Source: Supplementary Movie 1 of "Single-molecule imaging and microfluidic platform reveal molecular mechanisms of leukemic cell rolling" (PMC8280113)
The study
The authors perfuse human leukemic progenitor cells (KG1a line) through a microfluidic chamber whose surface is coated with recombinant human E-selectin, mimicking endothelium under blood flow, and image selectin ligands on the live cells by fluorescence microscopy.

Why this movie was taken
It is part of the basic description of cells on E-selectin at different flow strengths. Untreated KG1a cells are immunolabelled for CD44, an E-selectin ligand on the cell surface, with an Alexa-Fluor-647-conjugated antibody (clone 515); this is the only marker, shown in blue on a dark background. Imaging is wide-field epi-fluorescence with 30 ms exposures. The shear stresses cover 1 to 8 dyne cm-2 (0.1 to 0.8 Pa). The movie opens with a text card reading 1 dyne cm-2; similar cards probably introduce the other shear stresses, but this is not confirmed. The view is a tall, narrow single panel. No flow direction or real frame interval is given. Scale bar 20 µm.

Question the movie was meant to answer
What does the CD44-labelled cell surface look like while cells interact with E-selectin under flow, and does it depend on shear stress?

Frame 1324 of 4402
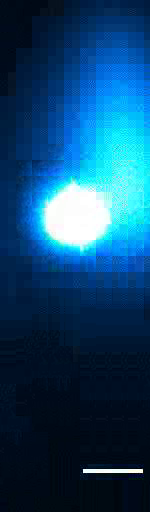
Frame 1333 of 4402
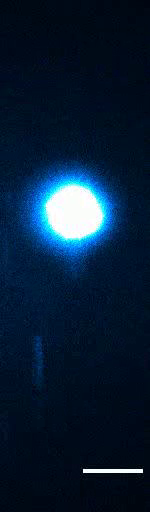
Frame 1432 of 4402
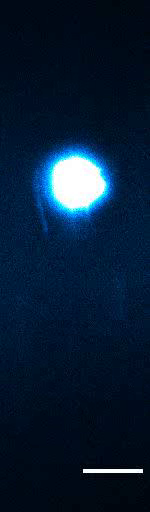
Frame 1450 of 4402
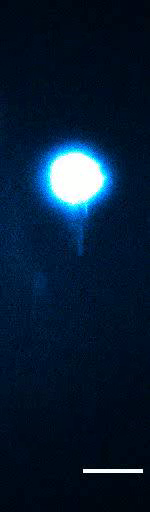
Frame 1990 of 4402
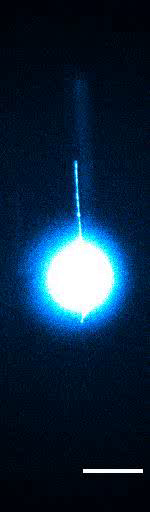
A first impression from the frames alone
A sling with a still tip shortens without buckling, and the cell front stays drawn to a point. Seen: the tip stays in place while the visible process falls from about 40 to 26 to 10 µm as the body closes on it. It stays straight, and the front is drawn out toward the processes at 1938 and 2061. Inference: slack membrane anchored only at its tip should bow or loop downstream, which is not seen. Either the sling adheres along its length and is covered by the body, or its surplus membrane is drawn back into the cell under tension. If under tension, the sling could pull the cell forward as well as provide sites to be overrun. The second process may cause the point at 2061.

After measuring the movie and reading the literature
Rolling leukemic cell covers a still membrane strand
In one recorded event, a thin membrane strand ahead of a rolling leukemic cell looks as if it shortens, but bright marks on its visible part hardly move over the floor while the cell closes on it, so the cell is probably rolling over a strand that is being held still; what holds it was not tested.

A leukemic cell rolling on E-selectin at 4 dyne cm-2 carries a long CD44-bright strand ahead of it. The first reader saw the strand shorten with a still tip and no buckling, and asked whether it is covered by the cell or drawn in under tension. The observation holds in this one event. From frame 1905 to 2057 the tip stays within about 8 px, while the exposed strand falls from about 46 to 14 µm because the body front advances.

The reader's own test was whether marks on the strand stay with the floor or travel to the body. In the single sling tested, they stay. Tip and middle mark remain within about 5 px of fixed positions over 1905-2009, and a third mark does so from 1937, while the front moves about 66 px over 1913-2009. Absence of buckling is therefore no sign of reeling: the visible part has no slack. The same kymograph detects retraction where it exists: in Movie 3, both sling tips run toward the cell, with marks following in the second, as in the paper's Supplementary Fig. 16. Here too, just before, the tip moved upstream about 30-35 px. Retraction came first, then holding.

What holds the strand was not tested. Landing and reattachment of slings are described in neutrophils, and the source's Fig. 9 draws a sling on the floor. Several results speak against firm adhesion: tip and marks slide together by several pixels and return, most at 2017; no in-focus remnant is seen behind the cell. A root under a no-slip rolling cell could also keep the strand still. Uptake at the hidden root is not excluded.

The pointed front is present, but does not establish tension. It is largest when two processes meet it, and a similar point exists before this sling is in focus. A simple glow-plus-strand model explains only part of it, so some true tenting remains possible. The cell is not consistently faster with a sling (0.33 against 0.47 px/frame before), though one surge is unexplained.

The second process was called freely streaming, yet its tip is nearly still from about 2033 to 2177. Repetition elsewhere is not shown: 0 of 3 other movies examined, with upstream-moving tips in 2 of 2 slings of Movie 3 and mostly in Movie 6.

The paper reports sling lengths, retraction and stable slings, and shows probably this recording in Supplementary Fig. 12 without comment. This is one new example of a known behaviour; the retract-then-hold switch is a modest extra.

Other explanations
1. Membrane taken up at the hidden root under tension, at the speed of the body, with the tip bound. For: straightness, and retraction into the cell just before. Against: nothing decisive; still marks exclude upstream motion of the exposed part but not uptake at the root. 20%.
2. Rolling geometry alone: the root lies under a no-slip cell where surface velocity is near zero, and flow keeps the free strand straight with no bond of its own. For: tip and marks slide together, and no remnant is left behind. Against: nothing decisive. Not testable without side view. 15%.
3. The pointed front shows tension on the cell. For: a glow-plus-strand model predicts about 3-6 px at 2025-2065 against 10-11 px observed, and it also under-predicts single-sling frames (3-4 against 5-7 px). Against: the model is crude in a saturated image, strand roots or microvilli add light, and a point of 5-8 px exists at 1785-1817 before this sling is in focus. Undetermined.
4. The sling pulls the cell forward. Speeds in px/frame: before 0.47; retracting 0.16; still sling 0.33; surge 1969-2025 0.80; two slings 0.34; sling 2 only 0.43; no in-focus sling 0.51. For: the surge. Against: otherwise no faster with a sling. The cause of the surge was not tested. Under 5%.
5. Drift or splice artefact: body and strand move differently in the same frames, so drift cannot make the closing. Rejected for the closing, not for the small sliding.
Rivals 3 and 4 can coexist with the others.

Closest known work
Nearest opened: PMC8230032 (neutrophil tether review, passages): slings swing to the front, reattach to the substrate and become load-bearing again. Same behaviour; neutrophils. Left as new: a KG1a example on E-selectin in which marks show the exposed strand is still.
PMC4928115 (Marki 2016, passages): neutrophil slings align with streamlines, hang for several hundred ms, then land on P-selectin substrate. Same landing; no mark tracking seen in passages read.
PMC8280113 (source, opened): stable and retracting slings, and a sling drawn on the floor; no mark test.
PMC9878504 (passages): KG1a tethers and slings on a cell layer; no such analysis in passages read.
PMC3433404 (recalled id for the 2012 neutrophil sling paper) could not be opened; nothing rests on it.

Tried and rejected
Cell speed as a sign of pulling: no consistent gain, apart from one unexplained surge. Front point as a tension sensor: not decisive. A remnant behind the cell: none in focus at the old tip position, which does not favour firm adhesion. Second process as freely streaming: from about 2033 to 2177 it is in focus with its tip within about 10 px, then leaves focus by 2185. Mark matches after 2009 are weak and inconsistent for the middle and third marks and were not used. Time was left in frames because the true interval of the main movie was not established.

